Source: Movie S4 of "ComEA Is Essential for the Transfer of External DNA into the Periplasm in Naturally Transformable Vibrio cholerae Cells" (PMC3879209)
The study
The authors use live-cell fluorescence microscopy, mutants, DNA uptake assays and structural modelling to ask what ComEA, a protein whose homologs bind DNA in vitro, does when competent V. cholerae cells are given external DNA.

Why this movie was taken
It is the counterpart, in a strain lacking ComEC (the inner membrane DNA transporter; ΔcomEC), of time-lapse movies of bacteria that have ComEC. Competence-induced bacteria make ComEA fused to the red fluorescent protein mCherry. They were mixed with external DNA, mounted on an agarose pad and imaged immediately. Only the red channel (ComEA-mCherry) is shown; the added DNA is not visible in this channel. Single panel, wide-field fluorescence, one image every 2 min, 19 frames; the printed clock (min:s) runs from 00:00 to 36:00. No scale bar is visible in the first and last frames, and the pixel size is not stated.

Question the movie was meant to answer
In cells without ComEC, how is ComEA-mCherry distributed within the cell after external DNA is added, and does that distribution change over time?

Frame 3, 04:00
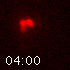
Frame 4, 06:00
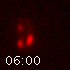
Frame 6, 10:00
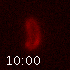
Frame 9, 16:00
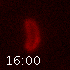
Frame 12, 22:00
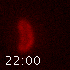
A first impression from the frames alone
The cell repeats the same gather, transfer and disperse sequence, starting at the same pole. Seen: ComEA-mCherry collapses at one pole at 04:00, is mostly in the other half at 06:00 and is spread by 08:00-10:00. After about 14 minutes spread, it collapses at the same pole at 26:00, occupies both ends at 30:00 and mostly the other end at 32:00. Both collapses complete within one two-minute interval and both follow the same direction. Inference: one end may be a preferred DNA entry site, with DNA then sliding or uncoiling toward the other end. It could also be an intrinsic pulse or oscillation of ComEA, or repeated periplasmic opening, with no new DNA. Known uptake models predict gathering on DNA, but do not obviously predict a repeated order. Two events in one cell could match by chance.

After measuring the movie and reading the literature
DNA-binding protein clusters twice at one cell end
In the one filmed bacterium lacking its inner-membrane DNA channel, a DNA-binding protein gathered at one end, moved towards the other and spread out, then about 20 minutes later gathered at the same end again; a second intake of DNA is the simplest cause, but no DNA was imaged.

What cannot be tested comes first. This movie shows one cell, red channel only. No DNA, pore or pilus is visible, and no no-DNA time-lapse exists. The cause of the repeat is therefore inferred.

What is seen is real. ComEA-mCherry, normally spread through the periplasm, collapses twice, and 2 of 2 collapses are at the same pole. The upper half normally holds 0.446 (SD 0.028) of the signal. It jumps to 0.86 at 04:00 and swings to 0.33 at 06:00; after 14-16 diffuse minutes it jumps to 0.71 at 26:00, passes 0.59 at 30:00 with both ends bright, and reaches 0.36 at 32:00. The cell drifts but does not flip.

It is not a copy. The second collapse leaves the far end visible, crosses more slowly, and has not fully dispersed at 36:00, when the lower pole is bright again. Clusters are clipped, and total signal doubles from about 18:00, before the second event.

A comEC+ cell (S3) goes through the sequence once, so one round does not require loss of ComEC. Neither S2 nor S3 shows a second collapse, and neither is long enough to test it.

Two DNA imports at one pole is the simplest account. In the paper's snapshots, foci require DNA, PilQ and ComEA's DNA-binding residues, and coincide with labelled DNA in ΔcomEC. The authors infer a single entry location, and a later paper cites mostly single, randomly placed pili in V. cholerae. A lone machine would be reused, and its cargo could only spread to the other end, so direction is no evidence of a preferred pole. Against this, a shared pole has a chance of one half, the first collapse already has two maxima, and its pattern matches a different cell as well as it matches the second collapse (0.94 versus 0.92). "Same pole" stands; "same pore" does not. Re-condensation of DNA trapped by the missing ComEC is the main rival. Why clusters disperse without ComEC is open; periplasmic nuclease is possible.

Fig. 6C already prints both collapses at the same end but stops before the second shift, and the text searched does not discuss the repeat. Gonococcal ComE and two labelled DNAs at one Campylobacter site are the nearest results elsewhere. The two key V. cholerae follow-ups were unavailable. What remains is modest: one periplasm without ComEC that appears to reset and respond again. Sequential two-colour DNA with labelled PilQ, in many cells, would decide it.

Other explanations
1. Same DNA re-condenses, or more length of one long molecule enters (about 20%). For: ΔcomEC cannot pass DNA inward, and ComEA signal rises before event 2. Against: 14-16 near-uniform minutes, then collapse at the starting end, not where the last clusters were.
2. Two entries at different points of the same pole by chance (about 12%). For: chance 0.5, n = 2; chitin-grown cells with DNA often show several foci per cell (viewed, not counted); pattern test does not exclude it. Against: V. cholerae reported to carry mostly single pili (cited).
3. Intrinsic ComEA pulse without DNA (about 5%). Against: diffuse ComEA without DNA, in ΔpilQ, K63E and R71D; all snapshots, so a rare pulse is not excluded.
4. Imaging artefact (about 3%). Against: the dim cell body stays in outline at 26:00-30:00, background is stable at 19-23, frames are independent. Clipping changes amounts, not order.

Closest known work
Nearest opened: PMC3879209 (source): same cell and both collapses in print, single-entry claim. Left over: the second shift (30:00-36:00), and noting that the pole repeats.
PMC3999279 (gonococcus, opened): ComE-mCherry moves onto imported DNA; entry is at random sites, then recruitment to the septum; the authors suggest incoming DNA pushes earlier DNA away. Differs: multiple sites, no repeated collapse in the passages read.
PMC10046745 (Campylobacter, opened): two differently labelled DNAs at one uptake location, nearest to repeated import at one site. Differs: another species, snapshots.
PMC8262900 (B. subtilis, opened): DNA binding near poles, no dramatic ComEA relocation.
PMC13249403, PMC6762196 (opened in part): pilus dynamics; no ComEA recurrence in passages read.
PMC4147865 and PMC6582970 (V. cholerae follow-ups): not available, so absence from print is not established.
PMC13168374 (abstract only): Geobacillus ComEA reversibly condenses DNA.

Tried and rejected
Rejected measures: low-threshold outline (halo); thirds by interpolated ends; silhouette registration, which ran to its search limits. Kept: fixed-row split, checked at rows 31, 33 and 35, order unchanged. Same-pore test by pattern matching: not specific, since another cell matches as well; rotations also ran to the search limit. No pole-preference statistic: one cell, two events. Flip, duplicate frames and bleaching inspected or tested and rejected.

